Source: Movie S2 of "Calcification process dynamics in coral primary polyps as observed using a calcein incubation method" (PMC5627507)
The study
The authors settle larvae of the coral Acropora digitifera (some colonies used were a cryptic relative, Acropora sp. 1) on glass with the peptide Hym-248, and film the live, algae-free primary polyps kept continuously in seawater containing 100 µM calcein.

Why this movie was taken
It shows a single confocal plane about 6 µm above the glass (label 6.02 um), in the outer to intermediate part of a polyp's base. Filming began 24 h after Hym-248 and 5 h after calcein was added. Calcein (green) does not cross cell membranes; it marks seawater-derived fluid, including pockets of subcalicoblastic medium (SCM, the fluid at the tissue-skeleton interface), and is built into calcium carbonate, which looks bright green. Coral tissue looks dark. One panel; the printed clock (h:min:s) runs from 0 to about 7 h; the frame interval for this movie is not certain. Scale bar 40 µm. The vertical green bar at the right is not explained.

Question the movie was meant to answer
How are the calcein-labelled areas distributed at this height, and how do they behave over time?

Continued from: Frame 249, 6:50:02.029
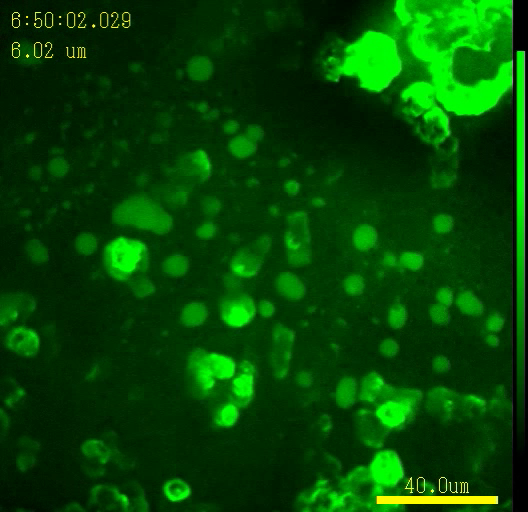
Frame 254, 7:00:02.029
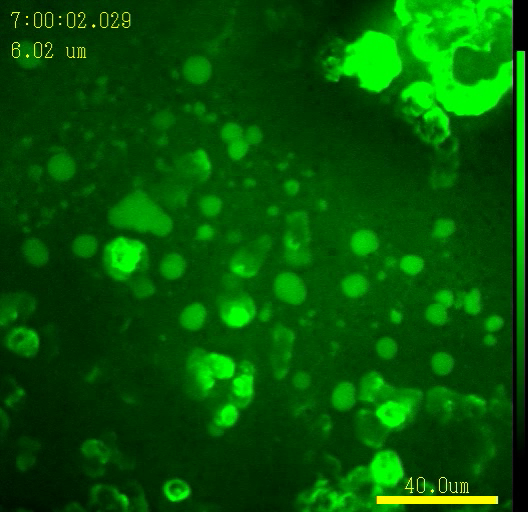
The pockets end the film still trading fluid, with filling now more common than break-up. In the touching trio above centre, one member grew from about 5 to 7 µm while its larger neighbour shrank from 9 to 7 µm, mostly within five minutes. The gain could account for over half the loss if both are spherical, so transfer, directly or by vesicles, is likely. The rebuilt large pocket kept expanding to a peaked body about 21 × 15 µm, while several spheres swelled smoothly, one at left from about 7 to 9 µm.

Losses stayed local: two small pockets right of centre shrank or frayed, and an outer right oval broke into a ragged cluster by 6:55, then partly regathered. The field-wide haze has returned, so brightness cannot show calcein uptake here.

Over seven hours, this level has held a labile fluid store beside structures that stay put and grow. The corner network has gone from faint lace to largely solid walls, about 3 µm farther out at its lower edge than at 1:10, and the thick-rimmed body has widened from about 9 to 14 µm. Pockets are fewer and no brighter than in the first hour, so this is probably calcification; delivery of pocket fluid to it remains unseen.

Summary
Two calcein-labelled systems share this level: labile fluid pockets and fixed, growing bodies that are probably skeleton. The corner network is lacy at 0:00, sharply rimmed at 1:10, thicker at 2:40 and largely solid by 5:40. Its lower edge advances about 3 µm between 1:10 and 7:00, roughly half a micrometre per hour, although saturation may exaggerate this. Many rim-labelled bodies also thicken or fill in place. Pockets grow no brighter, and if anything dim, so refocusing may explain the early sharpening but not the whole trend. In another coral, calcein stains crystals more brightly than SCM and leaves calicoblastic cells unlabelled (PMC3103511), so calcium carbonate deposition is the likeliest reading.

The pockets swell, exchange volume, break into clusters and often re-form within 5–30 minutes. The largest assembled by 4:45, collapsed at 6:30 and rebuilt by 6:50. Fusion and fission of fluid compartments probably drive this cycle. Some losses have no visible recipient, so fluid may also leave the plane. Delivery to mineral was not seen.

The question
The movie answers it clearly for distribution and partly for behaviour. At 6 µm, labelled fluid lies in many separate pockets, mostly 5–12 µm across, scattered through the tissue but sparse around the corner network (0:00, 1:10). About 60 are countable until 1:50, but only about 40 by 2:40 and afterwards, and the lower left is almost emptied of them. They repeatedly fill, merge, divide and disappear, as the 4:45, 6:30 and 6:50 frames show for the largest. Fixed bright structures instead thicken and fill (1:10, 2:40, 5:40, 7:00), consistent with calcification. One plane and five-minute sampling cannot show whether pockets are SCM or large vesicles, whether they connect, or where lost fluid goes. Coral macropinocytic vesicles measure only about 0.35–1.5 µm (PMC7032929), so a vesicle origin would need extensive fusion.

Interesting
First, break-up is often reversible: scalloped pockets become clusters that re-form. This could be a vesicle fission–fusion cycle, or squeezing by surrounding cells. I am fairly confident of the pattern, not the cause. Fast volumetric imaging with membrane and actin labels, plus actin or dynamin inhibitors, would test it.

Second, pockets avoid the dark zone around the corner network, and their number falls by about a third while the network thickens. Tissue there may differ, or fluid may be drawn into growing mineral. Both patterns are clear; a link between them is a guess. Cell markers and calcein pulse-chase could test it.

Third, mineral-like bodies show different forms: the thick-rimmed body widens from about 9 to 14 µm as its dark core fills, while elongated, weakly filled bodies show briefly at 0:10–0:20 and become clear again later in the same places. They are therefore fixed and probably near the edge of the imaged plane, perhaps crystals growing at different angles or rising from below. A dark core with a bright rim could mean mineral laid down before calcein was added. I am moderately confident that several are mineral. Birefringence or Raman imaging and z-stacks would test this.

